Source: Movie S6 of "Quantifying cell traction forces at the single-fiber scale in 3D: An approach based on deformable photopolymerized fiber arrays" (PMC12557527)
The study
The authors print layers of thin suspended hydrogel fibers by two-photon polymerization, seed cells on them, and compute 3D traction forces from how far each fiber is bent from the straight line between its anchored ends.

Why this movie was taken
It is an example of the force pipeline on one NIH/3T3 mouse fibroblast (Lifeact-GFP, an actin label; cell shown in green). Fibers are fibronectin-coated and far-red labeled; two orthogonal layers, soft (exposure 600 µs, 3.5 nN/µm), 80 µm long, 10 µm lateral spacing. These are computed renderings, not raw images. Left half: fibers colored by deflection (0 to 7.5 µm). Right half: fibers colored by force density (0 to 4.5 nN/µm), computed only where cell and fibers intersect. Each half has a small maximum projection (outer edge), a larger top view and a side view below. Bottom: plot of contractility (summed force, nN) against time (h). Total about 15 h; frame interval not stated. No scale bar is visible.

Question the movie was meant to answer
Where and how strongly does the cell deflect and pull on the fibers, and how, if at all, do its shape and total force vary over time?

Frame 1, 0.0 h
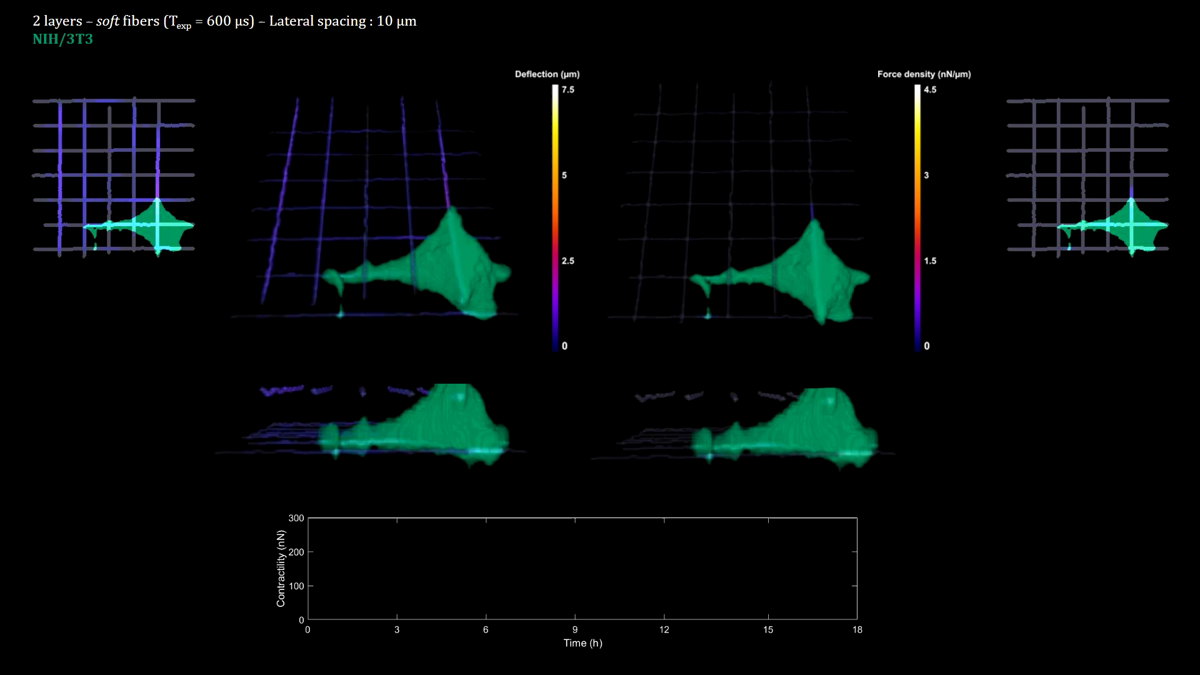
This NIH/3T3 fibroblast is suspended in a two-layer scaffold and already spans both layers. Fibroblasts generally bind fibronectin through integrins, which connect the fibers to actin. Myosin II pulls on that actin, so an attached cell stays under tension and bends any support soft enough to yield. Lifeact-GFP supplies the cell's shape here, but the rendered surface does not resolve stress fibers or adhesions. Upper and lower follow the rendered side view; the fluorescence movie of this same cell (Movie S1) codes the two layers the other way round, so which is truly on top is uncertain.

The cell is already spread and polarized. Its thick body rises from the lower layer to one upper fiber and tapers to a point along it. A long, narrow arm follows a crossing lower fiber, and a thin branch from its end reaches the neighbouring lower fiber, where its tip is rendered as a separate spot. The fibers are probably guiding these extensions.

Traction seems modest where it can be seen: the gripped upper fiber is deflected roughly 2 µm just beyond the cell tip, with low force density there. The cell hides most contact sites, and the contractility plot is still empty, so total force is unknown. Untouched fibers also show slight deflection, probably residual waviness or tracking error rather than pulling.

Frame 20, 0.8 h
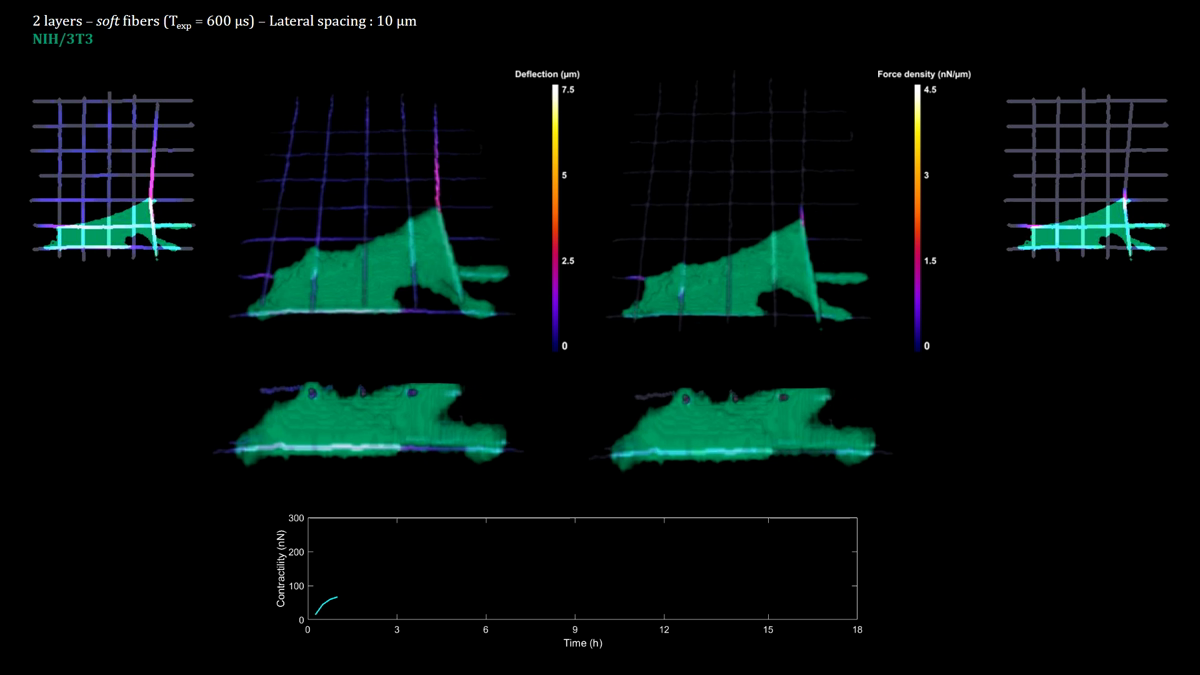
The fibroblast is redistributing toward its former arm and pulling harder as it does so. The thin branch that bridged two lower fibers was a precursor: within the first half hour the gap filled with a broad sheet, probably by actin-driven protrusion along and between the fibers. A spike then rose from this sheet toward the upper layer, and the cell now surrounds additional upper fibers, giving it a second set of high anchors. On the opposite side the body has thinned to narrow extensions along two lower fibers, separated by a concave edge that suggests tension.

The originally gripped upper fiber bends toward the new sheet, as expected if actomyosin shortens the cell between its anchors. Its visible deflection peaked near 4 µm, then eased to about 3 µm. Contractility nevertheless climbed from roughly 15 to 65 nN by 1 h on the plot, with slowing gains, so the load is probably being shared among more contacts.

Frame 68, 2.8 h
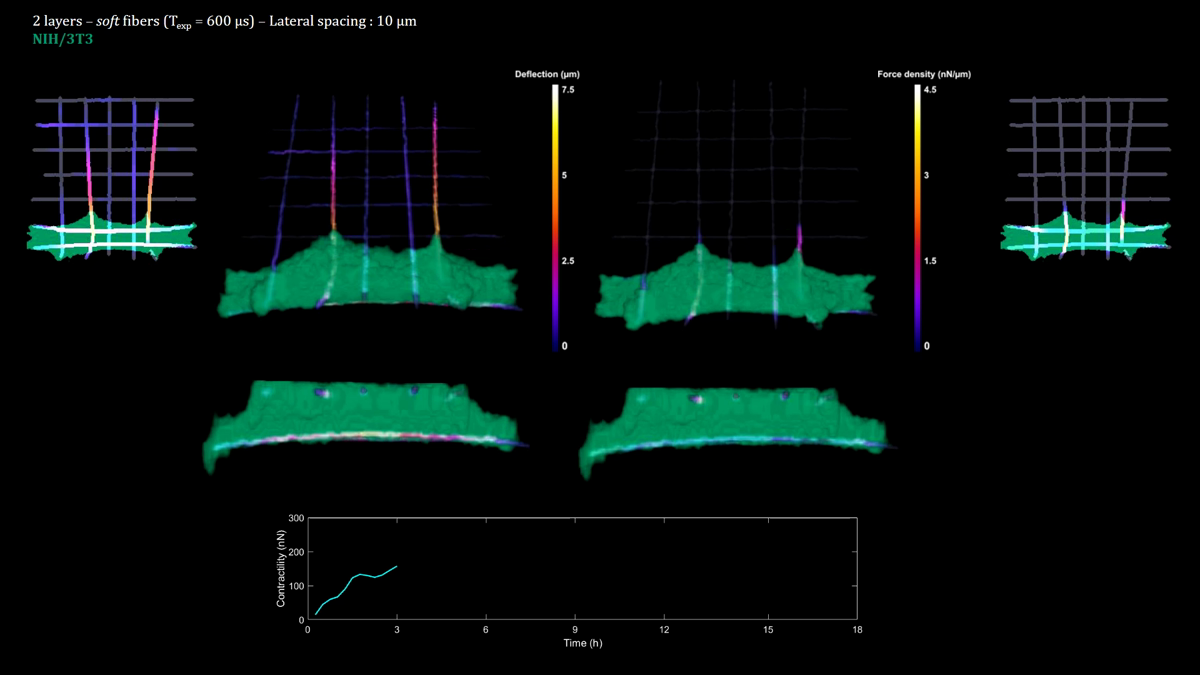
The fibroblast has changed from a lopsided triangle into a nearly symmetric band along two lower fibers, gripping all five upper ones. The concave gap filled by about 1.4 h and the tall tip shortened, so the narrowed side was not a retracting tail, as my last note could suggest, but a region that re-spread.

Contraction now works between paired anchors. The originally gripped upper fiber and one three fibers away bend toward each other by roughly 4 to 5 µm, while a lower fiber bows toward the upper layer, showing that the cell also squeezes the layers together.

Contractility doubled to about 130 nN by 1.8 h, plateaued, then resumed to about 155 nN. During the plateau the lower fiber's bow eased while the cell pulled a third lower fiber, which it released by 2.8 h. Total force probably held because load moved between adhesions, with actomyosin tension sustained throughout.

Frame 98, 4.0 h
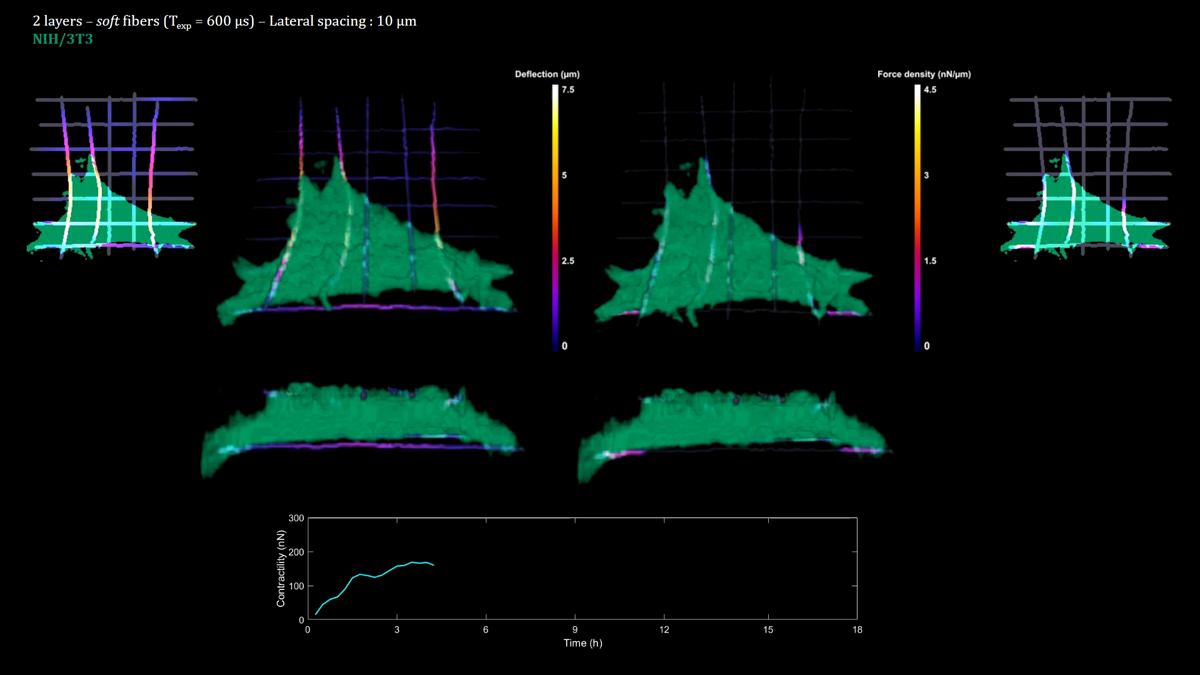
The fibroblast is polarizing again, advancing along the upper layer while loosening its hold on the lower fiber at its rear. The near-symmetric band becomes a triangle: from about 3.4 h cytoplasm climbs two neighbouring upper fibers, and by 4.0 h a broad sheet between them ends in two pointed tips. The fibers probably act as adhesive tracks for actin-driven protrusion.

The outermost of these two fibers, barely bent before, now deflects inward by about 4 to 5 µm, opposed mainly by the fiber at the far end of the array. Meanwhile the rear lower fiber's bow falls from near the top of the scale to about 2 µm. By 4.0 h force is mapped only near its ends, and the cell edge arches clear of its middle, which suggests central adhesions let go.

Contractility rises only to about 170 nN near 3.5 h, levels off, then dips to about 160 nN. Large reshaping thus costs little total force, supporting load transfer between adhesions.

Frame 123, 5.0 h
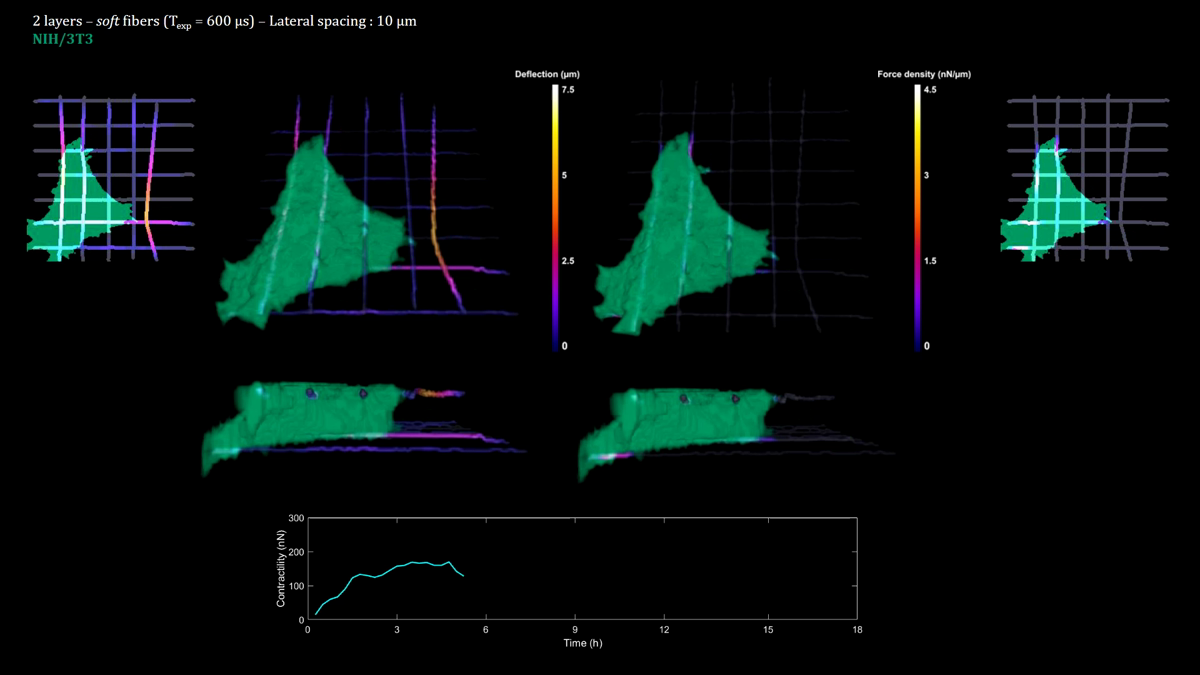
The fibroblast completes its polarization by withdrawing the arm opposite its new front. Before letting go, that arm was under strong local load: force density on the upper fiber at the far end of the array rose to roughly 3 to 4 nN/µm at 4.5 to 4.9 h. The cell then lost its far-end grip on the rear lower fiber, and by 5.0 h the whole arm had pulled back past two upper fibers, leaving a blunt edge. Tension probably outpaced adhesion strength, although regulated adhesion disassembly could do the same.

At the front, cytoplasm filled the notch between the two tips, and the two upper fibers there straightened to about 2 to 3 µm as their opposing anchor weakened.

Contractility fell from about 170 to 130 nN, so reshaping does cost force when a major anchor is lost, qualifying my last note. The drop may be overstated: the far fiber remains bent by about 4 to 5 µm, with its sharpest bend where it crosses the second-to-last lower fiber, and force there is no longer counted. The fluorescence movie of the same cell shows no actin at that site, so a cell remnant without visible actin, or sticking between the crossed fibers, might hold it.

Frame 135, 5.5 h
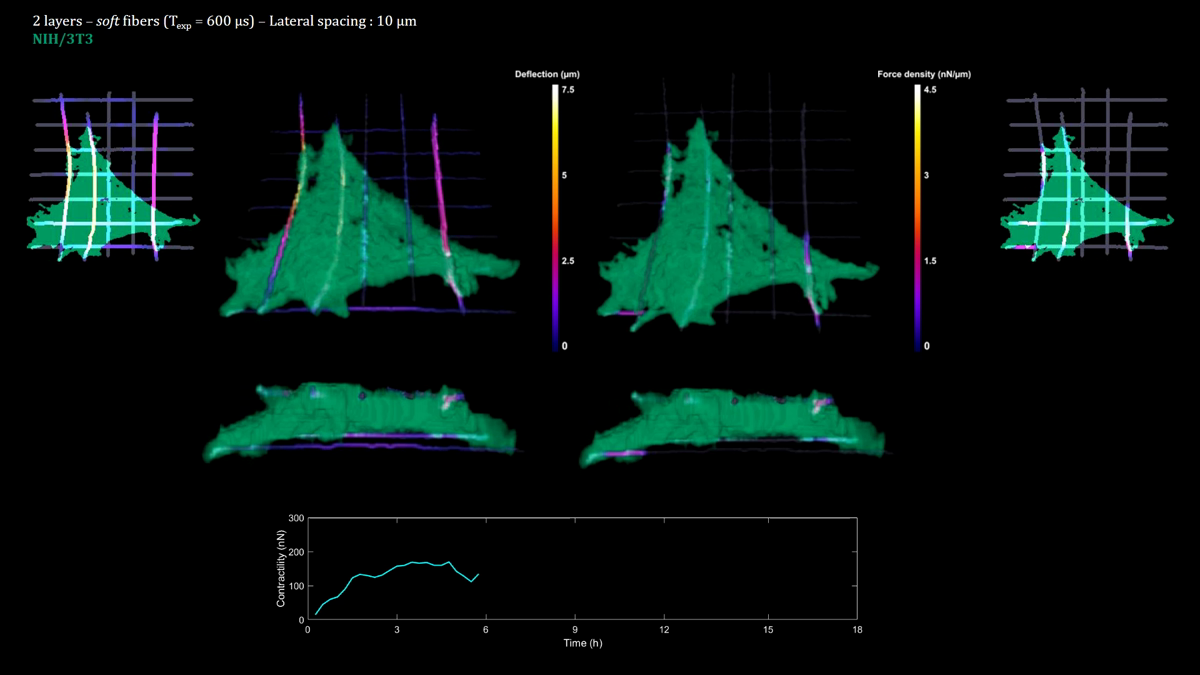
The fibroblast re-extends the arm it had just lost and so regains its opposing anchor before rebuilding tension. By 5.3 h a tapered process runs along the second-to-last lower fiber past all five upper fibers, with short branches gripping the far upper fiber. It broadens by 5.5 h. The fluorescence movie of the same cell shows the path empty of actin at 5.0 h and occupied again 15 min later, so the loss and the regrowth are both real. Such quick recovery probably means actin-driven protrusion along a fiber the cell had already adhered to.

At the front, the cell extends a tip along the second upper fiber while its sheet frays from the outermost one, which bends inward by about 4 to 5 µm with force concentrated near the remaining contact. A side spike briefly pulls a front lower fiber, then lets it go.

Contractility falls to about 110 nN, then recovers to 135 nN as force density on the far fiber rises. That fiber had itself relaxed to about 2 to 3 µm when it was counted again, so at least part of the drop was real; the curve appears smoothed over several time points, so its exact timing is less certain.

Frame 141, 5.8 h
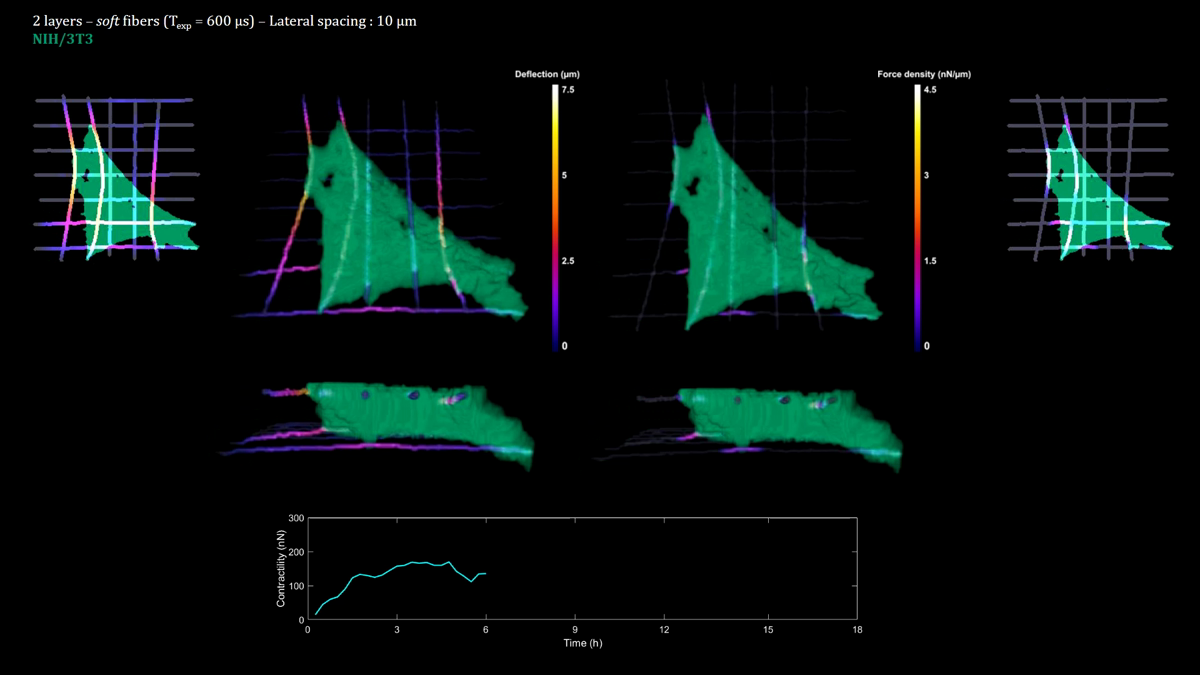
The fibroblast withdraws its ragged flank from between the outermost upper fiber and the lower layer, concentrating its pull on fewer anchors. The extensions along two lower fibers pull back past the outermost upper fiber. That fiber is now held only by a short patch near the front, where it still bends inward by roughly 4 µm, so this patch appears to be an important load-bearing contact. The new flank edge is smooth, as expected if cortical actomyosin is under tension between adhesions. Just outside it, a lower fiber remains bent by about 2 to 3 µm, showing that the cell still pulls there.

The opposite arm broadens and gains contact with the outermost lower fiber near its end. Beside it, the far upper fiber bends more, to about 5 to 6 µm, and its local force density reaches roughly 3 to 4 nN/µm.

Contractility holds near 135 nN, so losing flank contacts was offset by stronger pulling elsewhere. Unlike the earlier arm withdrawal, this retraction spared the main opposing anchor.

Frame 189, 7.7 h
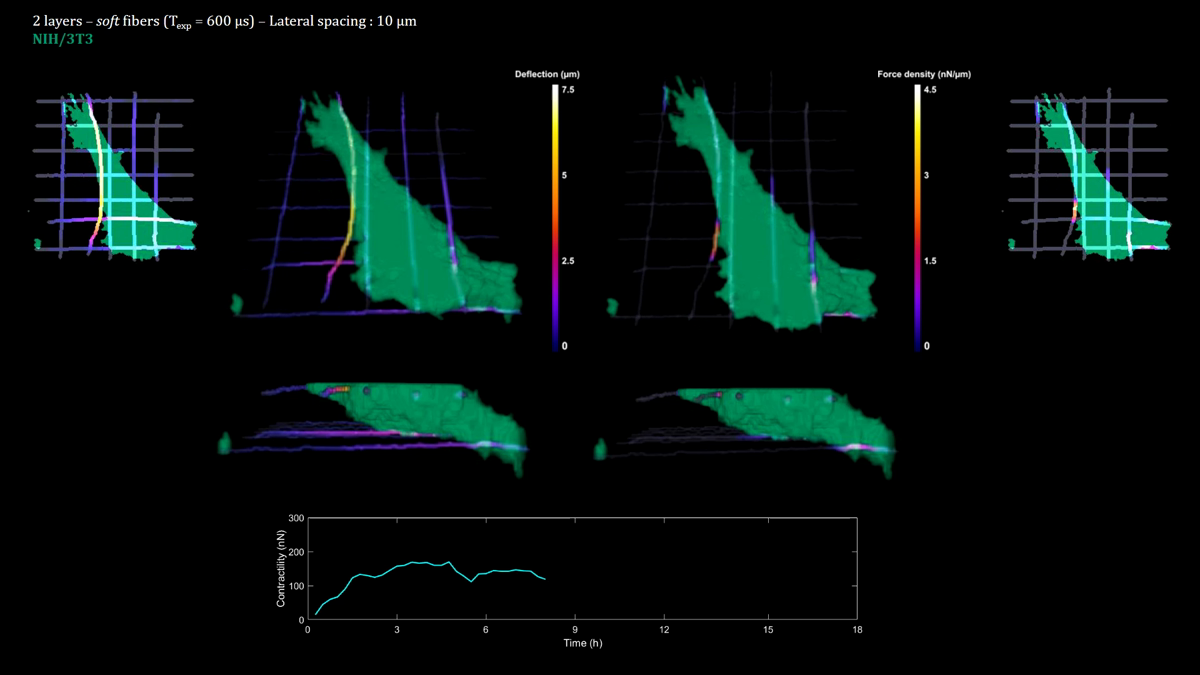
The fibroblast first builds tension across both layers, then sheds its flank on the outermost upper fiber and shifts load one fiber inward. By 6.0 to 6.3 h its tip has run along the two upper fibers at that side to the far end of the imaged field. It then stays there while the small gaps in its sheet close, and it bows the second-to-last lower fiber up by at least 5 µm. Contractility rises only slightly, to about 145 nN.

Between 7.4 and 7.7 h the flank lets go. The outermost upper fiber springs nearly straight, touched only by the ragged tip, and the lower fiber relaxes to about 2 µm. The cell now thins to a wedge in the upper layer there. The neighbouring upper fiber becomes the new edge anchor, bending by about 5 to 6 µm with force density near 3 nN/µm where the concave edge leaves it. Tension probably tore or disassembled the adhesions.

Contractility falls to about 120 nN, supporting the earlier reading that the flank patch was load-bearing: transfer was incomplete. Meanwhile the opposite side re-spreads along the last lower fiber. A separate speck of cell signal farther along it could be another cell or a fragment.

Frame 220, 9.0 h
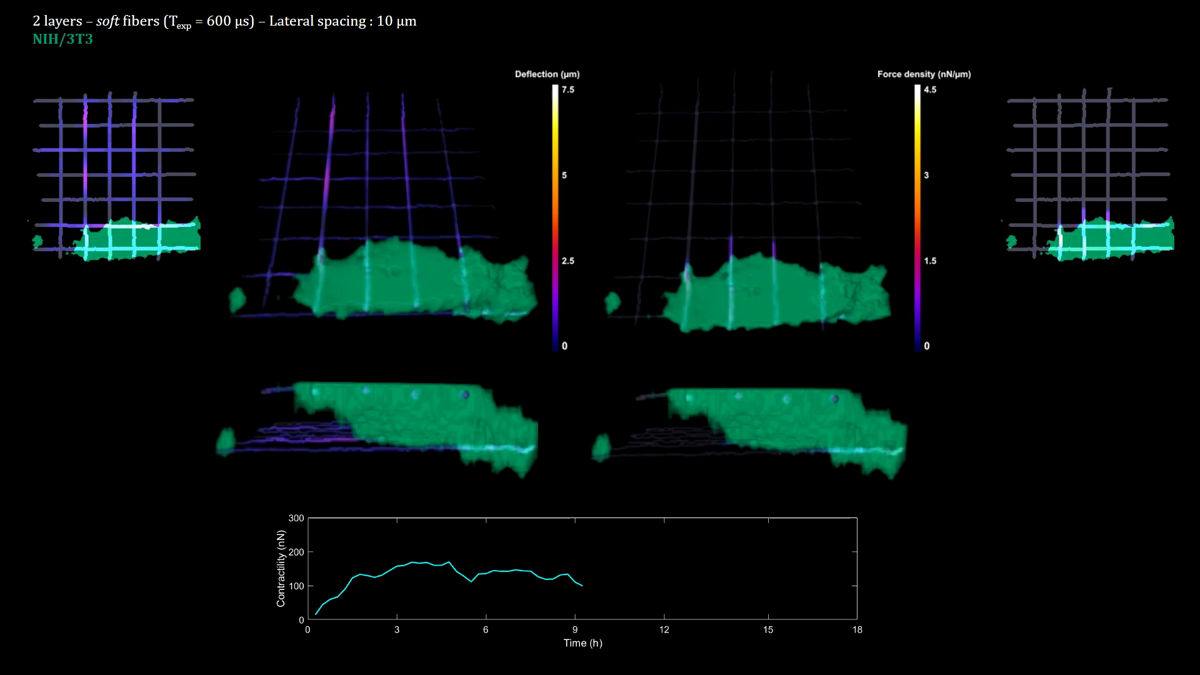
The fibroblast loses its long tail along the upper layer in a rapid retraction, after shifting its base toward the last two lower fibers. By 8.2 h it releases the outermost upper fiber and spreads along the second one near the base, filling the concave corner. It bows the second-to-last lower fiber by about 5 to 6 µm, and contractility recovers to about 135 nN. Its tip meanwhile narrows along the second upper fiber, so the region that led the advance near 4 h has become a tail.

Between 8.8 and 9.0 h that tail withdraws across about five lower fibers, roughly 50 µm, leaving a compact band. Both strongly bent fibers spring nearly straight, suggesting that stored tension pulled the cell in once tip adhesions failed. The cell stays spread, which argues against mitotic rounding.

On the plot, contractility is already near 110 nN at 8.8 h and then 100 nN. Load on the fifth upper fiber eased by 8.8 h while the tail's own fiber stayed bent, so anchors opposite the tail may have weakened first. However, the curve behaves like a running average over about three time points, so the early dip may only be the collapse blurred backward.

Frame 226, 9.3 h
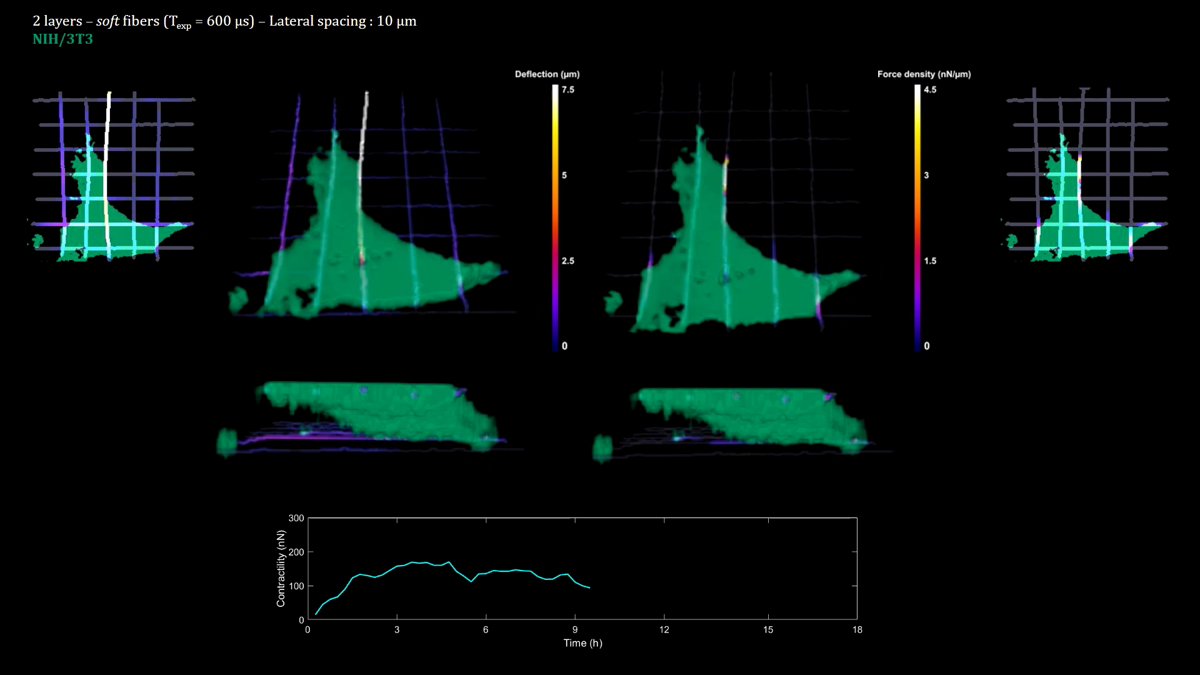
The fibroblast sends an arm back along the second upper fiber, roughly 35 µm in one time step of about 15 min, and again becomes a triangle. It also re-grips the outermost upper fiber near its base. The arm fills the space up to the middle upper fiber, while holes near its base and its ragged outer edge suggest patchy attachment. The opposite end narrows to a point on the second-to-last lower fiber, releasing the last one there.

This is at least 2 µm/min, well above the 28 to 68 µm/h reported for whole fibroblasts migrating on flat or fibrous surfaces (PMC4361054), so protrusion rather than translocation of the cell body carries it. The fluorescence movie of the same cell shows no actin along this path at 9.0 h, so the tail had really withdrawn. Any tether guiding the arm back must lack visible actin; the fiber itself may be guide enough.

The middle upper fiber reads at the top of the deflection scale, but this extends toward its anchored end, drops abruptly near the base and lacks matching curvature, so a tracking error probably inflates that local force. Contractility instead slips to about 95 nN, so recovered area has not yet restored tension.

